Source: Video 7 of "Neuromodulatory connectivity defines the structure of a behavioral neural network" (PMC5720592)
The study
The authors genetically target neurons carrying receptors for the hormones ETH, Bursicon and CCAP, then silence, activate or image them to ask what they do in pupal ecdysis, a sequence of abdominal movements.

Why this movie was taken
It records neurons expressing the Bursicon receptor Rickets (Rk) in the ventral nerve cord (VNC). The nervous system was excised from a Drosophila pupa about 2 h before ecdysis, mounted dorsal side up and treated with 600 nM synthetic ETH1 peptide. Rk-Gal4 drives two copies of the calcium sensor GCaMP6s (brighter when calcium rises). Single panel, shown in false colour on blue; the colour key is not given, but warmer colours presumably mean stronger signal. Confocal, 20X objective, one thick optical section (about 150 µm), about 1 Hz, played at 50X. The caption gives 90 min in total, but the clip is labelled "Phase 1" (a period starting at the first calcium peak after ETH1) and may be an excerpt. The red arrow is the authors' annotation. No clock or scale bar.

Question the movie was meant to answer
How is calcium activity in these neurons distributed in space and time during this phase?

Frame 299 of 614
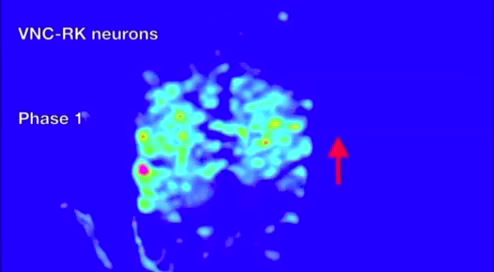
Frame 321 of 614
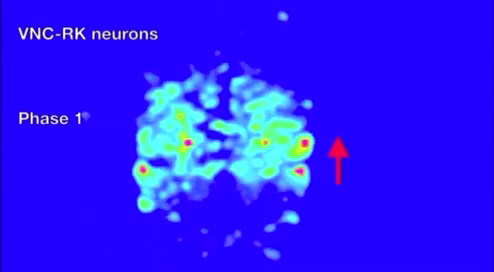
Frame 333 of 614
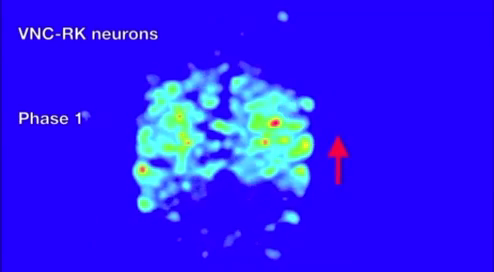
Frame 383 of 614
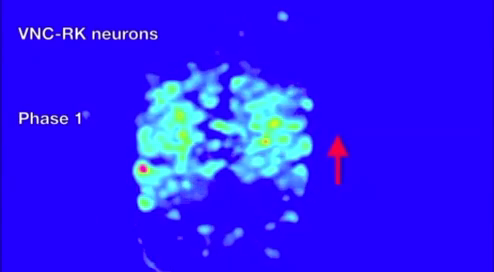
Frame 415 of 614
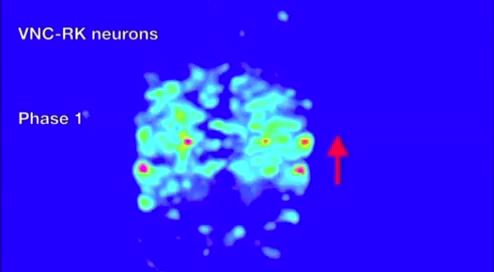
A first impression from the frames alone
Left-right exclusion may act at one level of the cord but not at the level behind it. Seen: the two rear members are often bright together, but their forward neighbours rarely are. The first side's outer spot is bright at 299, 483-490 and 543 while the opposite forward member is low. The opposite forward member is bright at 321, 415, 455, 508-513, 585 and 595-613 while the outer spot is low. At 560, where the outer spot is active, the opposite rear member ignites but its forward partner is weak. When the opposite pair joins a first-side surge early (about 439 and 585), the outer spot does not flare. Inference: crossed inhibition or competition for shared drive may be stronger in the forward neuromere. That would make alternation level-specific, which the notes' general verdict of 'overlap, so no strict alternation' would hide. The rear cluster saturates the display, so alternation there may be masked.

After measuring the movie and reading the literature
Level-specific left-right exclusion rests on one saturated spot
In one fly nerve cord the left and right sides tend to take turns at both levels examined; most of the apparent difference between levels can be reproduced by one rear-left spot that stays lit and saturates the false-colour display, although a weak real difference is not excluded.

What could not be tested comes first: there are no raw traces, no second animal and no manipulation of inhibition, so the proposed mechanism (stronger crossed inhibition in a forward neuromere) is untested. One measurement also went against my reading and is given below.

The visible pattern is real as colour. In frames 291-613 the forward-left spot overlaps 0 of 6 bright epochs of its forward-right partner, while the rear-left spot overlaps 6 of 6 of its partner's. But the forward-left spot has only three bright epochs, and circular shifts give zero overlap 17% of the time. It also rises partly with its partner around frames 441 and 559.

The level interpretation is not supported. Crossing the levels gives the same counts: forward-left overlaps 0 of 6 rear-right epochs, and rear-left overlaps 6 of 6 forward-right epochs. The threshold result depends on which left spot is used. The rear-left spot is above index 85 for 81% of the window, the forward-left for 8%. When I added a clipped plateau with a slow tail to the real forward-left trace, its antiphase correlation with the partner fell from -0.44 to -0.22, close to the rear pair's -0.24 to -0.31. A large plateau is therefore sufficient; a mild one is not, and that it is the cause is inference.

Phase 2 of what looks like the same preparation reverses the raw ordering: forward minus rear is +0.15 to +0.55. There the forward-left spot is also on a plateau, and the forward pair overlaps in 14 of 15 epochs while still alternating by rank.

Against this, after detrending the forward pair in the main movie is more exclusive than the rear by 0.22, beyond its shift null (bootstrap -0.33 to -0.01); the raw difference is within chance (P 0.30). A saturated-area readout does not remove the detrended difference, and Phase 3 differs in the same direction after detrending. A weak real difference remains possible, and I give the novel case 15%.

The source paper already describes Phase 1 as lateralised alternating waves from intermingled signals and separates slow-baseline from oscillatory regions (Fig 5 and its supplement). Pupal muscle imaging reports a bilateral posterior Lift with alternating rolling contraction (PMC8331185), so even a true effect would have a known behavioural parallel. What is left as new is only the level-by-level comparison of two spot pairs in one preparation. Raw traces from several animals would decide.

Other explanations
(a) Stronger crossed inhibition in the forward neuromere (first reader), about 7%. For: 0 of 6 forward overlaps and the detrended difference. Against: LF also overlaps 0 of 6 RR epochs; Video 5 reverses the raw difference (+0.15 to +0.55) and the detrended one is positive though its interval touches zero (-0.02 to +0.21). No inhibition was tested.

(b) A weak real level difference of other origin, for example more bilateral posterior drive as in the Lift (PMC8331185), about 18%. For: detrended difference beyond its shift null in Phase 1, same direction in Phase 3, LR bumps at right surges. Against: RR shows no plateau and does not rise in 4 of 5 left surges, and the simulation reproduces a fall of this size.

(c) Tonic and phasic cells overlapping in the 150 µm section at LR. For: the authors cannot assign their regions to cells. Compatible with the best explanation; cannot be separated here.

(d) Noise, drift or frozen frames, under 5% for the forward trace. Against: slow drift, no identical successive frames, signs stable across ROI sizes. For: few epochs, and raw correlations within chance.

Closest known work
Nearest: PMC5720592 (source, opened): same movie; lateralised alternating Phase 1 waves and two region types, one with slow baseline. Left as new: only the level-by-level comparison, which here does not support the claim.

PMC8331185 (opened passages): Phase 1 muscle bouts combine a bilateral posterior Lift with unilateral alternating rolling contraction; posterior compression is prolonged, anterior transient. Same: level-dependent bilaterality in the same phase. Differs: muscle in whole pupae, not Rk neurons.

PMC4637366 (opened passages): isolated larval cord, asymmetric activity in thoracic and anterior abdominal segments, bilateral synchrony at wave start. Differs: larva, no ETH.

PMC9018013 (opened passages): anterior asymmetric and posterior symmetric rhythm modules in larvae. Same kind of level specificity; different stage and drug.

PMC8716061 (opened passages): left and right motoneuron regions in antiphase in ecdysis preparations; pooled per side.

PMC4581697 (opened passages): alternating rolling contractions in pre-ecdysis; behaviour only.

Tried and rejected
- Fixed colour thresholds: reproduce the impression but follow LR's plateau.
- Raw correlations and rise-rate correlations in the main movie: not beyond chance at either level, so they decide nothing.
- Area readout of LR, meant to remove saturation: did not remove the level difference.
- Shift test of the level difference: raw P 0.30, detrended P below 0.01; the latter is against my reading.
- Plateau simulation on LF: offset alone with clipping gives -0.29, tail alone -0.27, both -0.22; an offset of 40 with clipping leaves -0.42, so a mild plateau is not enough.
- Peripheral-process signal as unsaturated left marker: bursts at 293, 383, 433, 477, 533, 555, 581, three of seven within 8 frames of an RR onset.
- Positive controls: Video 5 gives significant antiphase (detrended, both levels; raw, rear only, forward P 0.28). Video 6 gives rear co-activity beyond chance; forward positive but raw not beyond a two-sided null.

